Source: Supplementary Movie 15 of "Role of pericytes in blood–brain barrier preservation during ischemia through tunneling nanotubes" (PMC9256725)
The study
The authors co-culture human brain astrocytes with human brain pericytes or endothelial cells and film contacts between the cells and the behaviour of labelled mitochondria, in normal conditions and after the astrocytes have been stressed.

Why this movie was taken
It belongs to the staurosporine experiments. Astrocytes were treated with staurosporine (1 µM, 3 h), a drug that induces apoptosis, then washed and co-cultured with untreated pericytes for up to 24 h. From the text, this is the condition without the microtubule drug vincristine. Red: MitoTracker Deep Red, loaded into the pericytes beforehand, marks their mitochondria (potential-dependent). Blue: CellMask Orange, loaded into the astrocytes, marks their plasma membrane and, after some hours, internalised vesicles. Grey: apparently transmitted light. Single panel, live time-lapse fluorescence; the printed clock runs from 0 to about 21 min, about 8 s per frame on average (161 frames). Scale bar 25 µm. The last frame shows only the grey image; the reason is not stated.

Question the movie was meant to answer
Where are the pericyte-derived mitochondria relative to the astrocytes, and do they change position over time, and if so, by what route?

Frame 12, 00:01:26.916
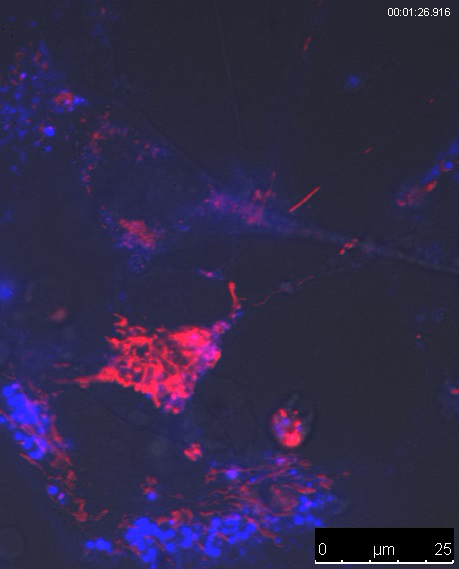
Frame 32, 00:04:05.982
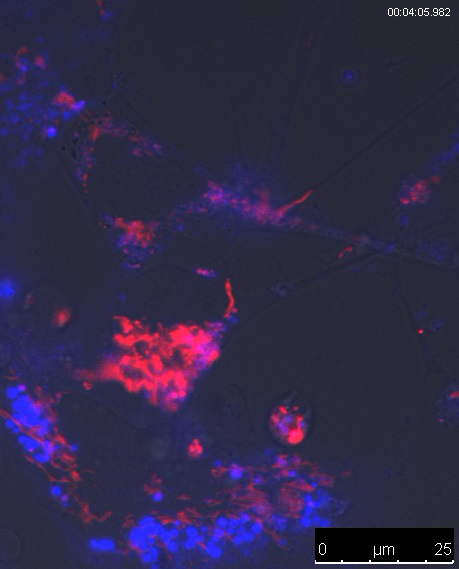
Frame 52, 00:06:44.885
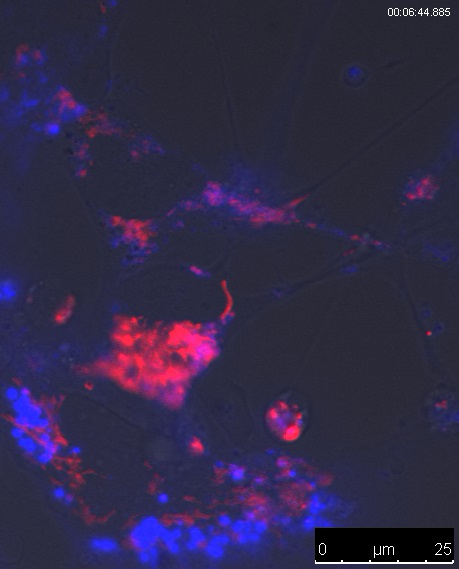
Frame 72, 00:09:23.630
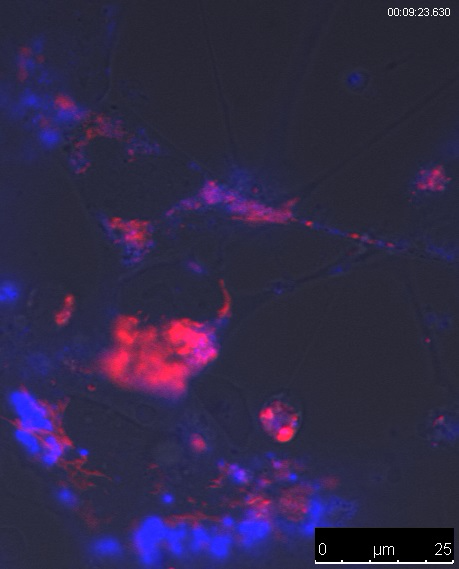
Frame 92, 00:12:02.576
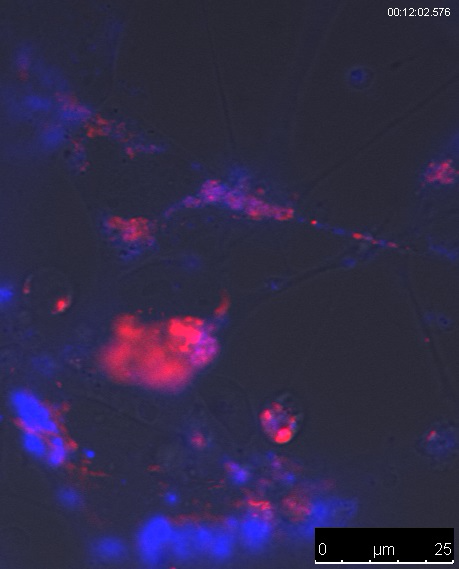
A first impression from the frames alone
A small, possibly ring-shaped mitochondrion is left behind as the cell's tail disappears. Seen: around frames 10-12 a small bump appears under the mitochondria-filled tail. By frames 19-28 it is a separate, ring-like MitoTracker object. It stays small and sharp in nearly the same place to about frame 97, while the tail blurs and is gone by about frames 70-80. Known: stressed mitochondria can form rings, and in other migrating cells damaged mitochondria are shed into migrasomes on retraction fibres (mitocytosis). Inference: the pericyte may be leaving mitochondria behind on a retracting process, a route that needs no bridge. Alternatively, the organelle stays in a thin tail that has gone out of focus. The notes do not mention this object.

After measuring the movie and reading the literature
Mitochondrion seemingly left behind: mostly focus drift
A tiny red mitochondrion seems to be left behind when a pericyte's tail vanishes, but the tail mainly goes out of focus, the speck lay under the tail from the start and itself fades by about frame 90, and the late speck credited to it is a different one nearby.

The question is whether a pericyte drops a ring-shaped mitochondrion as its tail withdraws. The tests that would decide it, a z-stack and a pericyte membrane label, are not available, so ownership of the object stays untested. The claim rests on one object in one recording.

A small MitoTracker object is really there, about 1.8 um wide, just under the left tail. Its story needs three corrections. First, it does not appear at frames 10-12: a bulge is already present at frames 1-5. Second, it is a hook touching the tail, then briefly a loop, then a bar; the central dip is shallow, so a bent filament fits as well as a ring. Third, it does not last to frame 97. It fades to noise by about frame 90. The later sharp spot is another object 7 um to the left; both are visible together at frames 72-83.

The tail's early disappearance is mainly optical. Sharpness drops in the central cell and in another cell's vesicles while the round cell sharpens, and the uncropped field (movie 14, same recording) shows both trends. To frame 58 the tail's summed red is conserved while its peak halves, as defocus would do. Against this, the later sum falls more than simulated blur or the body does. But the other tail of the same cell, with no such object below it, loses as much (2 of 2 tails). That speaks for a whole-cell cause, either focus or real rounding-up, rather than an event at this tail. Another cell's tip loses signal only late, so fading is not uniform.

The object does not clearly behave like a deposit on the dish. It creeps about 1.7 um in nearly the direction of a bead at the lower-left astrocyte, though less far. It may belong to that flat neighbour; the authors' astrocyte outline passes close by. No fibre or enclosing vesicle is visible. Isolated red spots are common: 72 in the full field, 33 of which come and go within the movie.

In sampled frames of four independent movies I saw no such event, but the search was not systematic.

The paper does not mention the object; arrows in Fig 7A1 mark another cell, and Fig 6 and Supplementary Fig 4 show fixed cells. Release of mitochondria in migrasomes is already known in endothelial cells with membrane markers and electron microscopy, and ring-looking mitochondria are often indented spheres. Seen: a speck in changing focus. Untested: shedding, damage, uptake. Inference: shedding about 5%.

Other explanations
Main alternatives:
1) Real rounding or partial withdrawal of the pericyte, object still in a thin unlabelled process (no shedding): ~15%. For: late loss in 2 of 2 tails, beyond blur. Against: vesicles of another cell blur at the same time; early signal is conserved.
2) Mitochondrion truly shed on a retraction fibre or in a migrasome (mitocytosis): ~6%. For: size fits; tail signal finally drops; object separates from the tail. Against: no fibre or enclosing membrane seen, object creeps and is lost by f90, loss equal in the other tail.
3) Debris or dye aggregate: ~4%; not excluded.
Within the best explanation, which cell owns it is open: a) a flat neighbouring or underlying cell: for, creep direction like the lower-left bead, the authors' blue astrocyte outline passes close to this place, a transmitted-light cell edge lies just below; against, blue at the object (34-36) is only between the haze above (40-44) and background (27-29), and red bleeds into blue. b) the pericyte: for, the hook touches the tail at f18-26.
Separate from these, a true stress ring: ~15% as to shape. Against: loop seen only briefly and the dip is shallow; rings can be indented spheres (PMC5762872).

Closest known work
PMC12226421 (opened, passages): HUVECs release mitochondria in migrasomes, shown by WGA, TSPAN4, MitoTracker and TEM, increased by AGEs, with uptake by recipient cells. Same: MitoTracker object outside a vascular cell's body. Differs: membrane and migrasome evidence, absent here. What would be new is only the cell type (brain pericyte with stressed astrocytes), and it is not shown. PMC5762872 (opened, passages): after CCCP, ring-looking mitochondria are mostly indented spheres; different trigger, and resolution not available here. Seen only as search abstracts: PMC9023195 and PMC9786993 (migrasome reviews), PMC8926840 (neurons release injured mitochondria). The original mitocytosis paper (Jiao 2021) was seen only in a reference list. Searches on pericyte migrasomes or pericyte mitochondrial release gave no direct match.

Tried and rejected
Phase correlation for drift gave inconsistent shifts, so landmarks were tracked instead. A transmitted-light vesicle track was weak and not used. Cell-edge half-maximum was noisy. Blue at the object as a test of ownership was inconclusive because red bleeds into blue. The box around the long beaded process included other bright cells, so its sum is not used; another cell's tip did not lose signal until late (78 at f3, 104 at f88, 42 at f148), so fading is not uniform over the field. Direction of focus drift (towards or away from the glass) could not be fixed. Repeated or spliced frames were not specifically tested; no jump was seen in the kymographs. Bleaching: body signal is about steady to f71, so it does not explain the early tail blur; it may add to the late loss. The spot detector recovers both the object (f45-77) and the second spot (f81-101).

